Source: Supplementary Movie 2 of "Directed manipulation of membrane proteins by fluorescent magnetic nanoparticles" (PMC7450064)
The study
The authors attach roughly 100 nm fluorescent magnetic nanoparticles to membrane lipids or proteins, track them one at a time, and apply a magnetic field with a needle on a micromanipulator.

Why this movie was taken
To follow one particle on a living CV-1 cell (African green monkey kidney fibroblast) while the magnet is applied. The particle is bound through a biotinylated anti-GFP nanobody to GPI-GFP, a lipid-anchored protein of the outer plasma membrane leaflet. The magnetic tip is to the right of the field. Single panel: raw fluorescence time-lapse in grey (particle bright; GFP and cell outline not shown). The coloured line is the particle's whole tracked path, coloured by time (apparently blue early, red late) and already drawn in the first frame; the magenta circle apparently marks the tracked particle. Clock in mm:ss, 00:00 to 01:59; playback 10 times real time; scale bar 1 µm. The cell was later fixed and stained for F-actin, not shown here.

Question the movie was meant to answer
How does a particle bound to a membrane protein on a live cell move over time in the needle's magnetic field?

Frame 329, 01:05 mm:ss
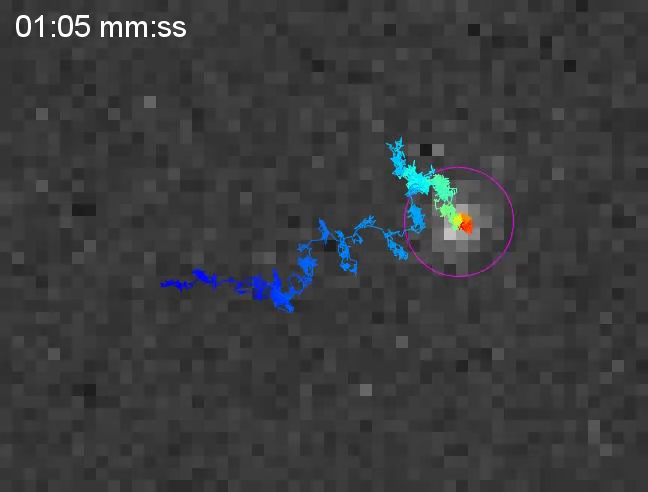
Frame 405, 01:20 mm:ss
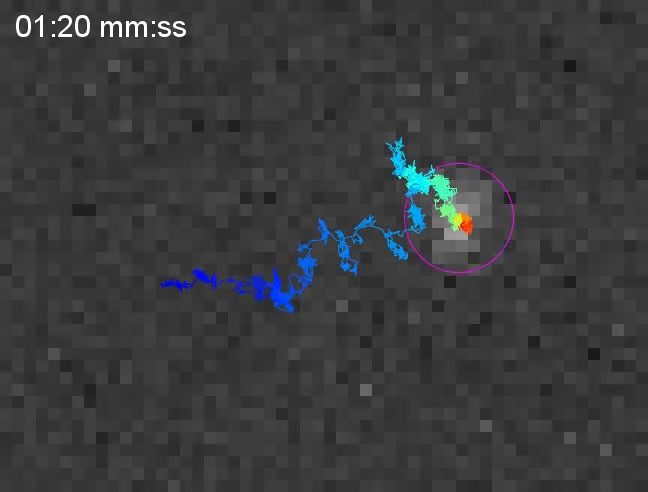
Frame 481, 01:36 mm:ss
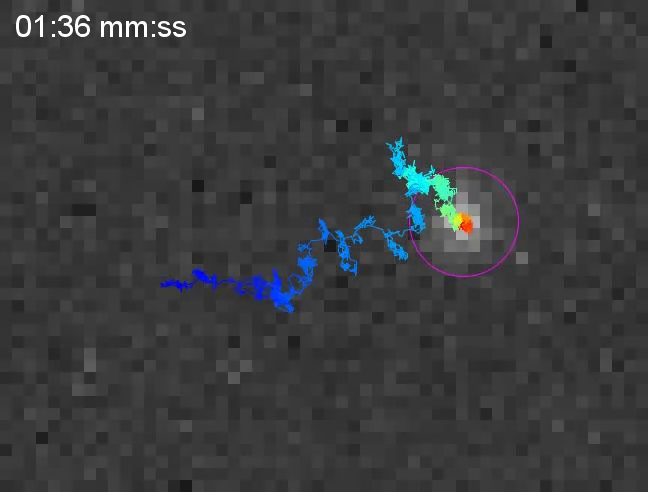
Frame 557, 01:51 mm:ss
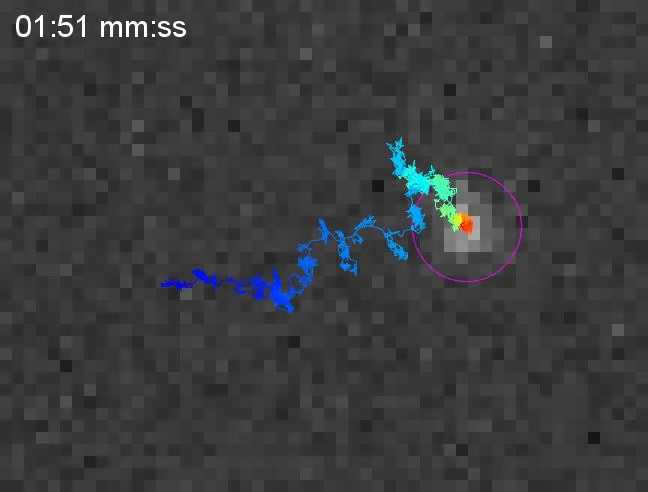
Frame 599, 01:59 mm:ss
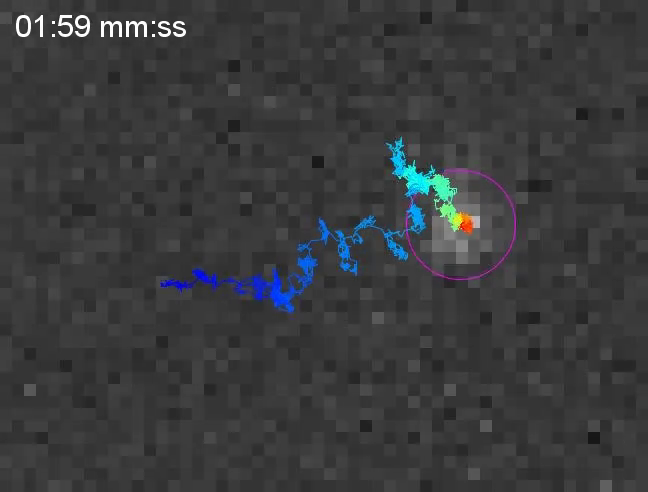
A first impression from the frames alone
Lasting arrest of a previously mobile anchored GPI-GFP, either jammed by the pull or bound. Seen: from about 61 s the particle stays within tens of nanometres for nearly a minute, after covering about 2.3 µm toward the needle mostly in the first 50 s. It is dimmer than at the start, which should worsen localisation, yet its positions scatter less, so the quieting is unlikely to be a tracking effect. Established: GPI proteins and their crosslinked clusters are usually reported to arrest for only fractions of a second to a few seconds. Inference: the notes favour binding, but the stop lies at the magnet-side tip of the oblique band, so the pull could be holding the cargo in a corner from which it would diffuse when released. Crosslinking, caveola or pit capture, and sticking remain possible.

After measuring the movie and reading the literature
Magnet-pulled particle on a cell stops moving
One magnetic particle tethered to a lipid-anchored protein was dragged over 2 µm across one living cell and then stayed within tens of nanometres for the last minute of the movie, as the authors report; it sits too still for the weak magnet alone to be pressing it against a barrier, but what holds it was not tested.

What is untested comes first. The field is never removed or reversed during the stop, no pit or caveola marker or actin drug is shown, and there is one particle on one cell. Cause and partner are inference.

The stop itself is seen, 1 of 1. Two independent ways of locating the particle agree. It moved 2.3 µm toward the needle, slowed in steps (D 0.0098, 0.0043, 0.0016 µm²/s), slid at 55-60 s and stopped at about 61-62 s. In each later 10-s bin it varied by 13-31 nm per axis; no earlier 10-s window was as quiet. Spot width and background stayed steady while brightness fell, so focus or bleaching cannot explain it. It was not perfectly still: late on it wandered 56-69 nm, including 47 nm away from the needle. Movie 1's near-static spot drifts as much without any cell, so I draw nothing from this. Fast jitter of 14-16 nm slightly exceeds my modelled noise of 5-12 nm.

The reader asked whether the pull was jamming the cargo or the cargo was bound. At the authors' 13 fN, or the roughly 25 fN inferred from this track, heat would push a pressed particle back by hundreds of nanometres. Simulated corners, narrow ones included, gave at least about 73 nm of scatter along the pull up to 50 fN; 0.4 pN was needed to approach 20 nm, against 13-21 nm seen at 60-90 s. The paper's own barrier example, a particle pulled against a bilayer gap, keeps sliding and makes large excursions. So jamming alone is unlikely, provided the uncalibrated force on this cell was not over ten times larger.

Capture or sticking fits best, but not uniquely. The stepwise slowing speaks against one sudden bond, and a tiny cage or extreme friction (D below about 3e-5 µm²/s) would look the same over 28 s.

The authors already report and plot this stop and offer both a barrier and specific capture. They say bilayer particles become immobile irrespective of the needle, while 3 of 3 after-magnet tracks in Fig. 3 are mobile. The nearest other paper opened has GPI-protein arrests of about 1 s, with small, fast-bleaching labels, so the longer stop here is not a like-for-like contrast. What is left as new is one argument about one particle: its jitter is too small for femtonewton jamming.

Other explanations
1) Held against a barrier by the pull alone: about 5%. For: stop at the magnet-side end beside dense actin (Fig. 4b). Against: scatter, Fig. 2c, and the late 47 nm move away from the needle (if not drift). A barrier may still have guided the approach.
2) Cage only a few tens of nm wide, no bond: about 12%. Not excluded; the 14-16 nm jitter may include about 10 nm of real motion.
3) Extreme friction without a fixed bond (accumulated contacts or matrix): about 8%. For: stepwise fall in D. Against: needs D to fall at least about 300-fold; the free-slow model fits only below about 3e-5 µm²/s.
4) Tracking, focus or bleaching: about 1%.
5) Magnet removed at about 60 s: about 1%; this would give diffusion (1 of 1 in Movie 1).
Within capture, sticking, crosslinking, coated pit and caveola cannot be separated. The authors told reviewers that bilayer particles become immobile irrespective of the needle and mostly come free while still pulled; a near-static spot in Movie 1 shows immobility without a cell.

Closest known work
PMC7450064 (source, opened): the same event and the same classes of explanation; nothing in the observation is left as new. Nearest other paper opened: PMC5691105, where Thy1 and prion protein arrest for observed durations of about 0.7-1 s at sites 3.5-24 nm wide, and CD59 clusters STALL for 0.57 s in about 50 nm, actin-dependent. Same: GPI proteins held within tens of nm. Different: no pull, 37 °C, small dye that bleaches in about 1.1 s, so minute-long stops of a 100 nm particle are not comparable. PMC7563750 (opened, passages only) only cited the STALL papers. One original, PMC2064217, could not be opened. PMC11106487, PMC7988330, PMC13113970, PMC9929934: search openings only. Left as new: only the jitter-versus-force argument for this one particle.

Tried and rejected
Rejected: dimming, defocus, circle placement; repeated frames; jamming at calibrated force, including narrow wedges added on review; magnet removal (Movie 1 median steps 0.52, 0.54, 0.43 µm). Positive control: the 1 near-static spot in Movie 1 measured by the same kind of fit gave SD 36 x 21 nm and about 97 nm net drift, so slow drift as large as the late wander occurs there without a cell. Not rejected: very slow free motion (D under about 3e-5) and a tiny cage. Jitter skew in x was small, -0.13 and -0.21, no sign of a wall. Simulation is simple (moves into walls refused; D fixed at 0.01 or 0.04 µm²/s; noise 14.7 nm). In very narrow wedges the sideways scatter alone could match (16-29 nm); the along-pull scatter rules those out. Searches found no other magnetically dragged GPI protein, within ten searches of titles and abstracts.

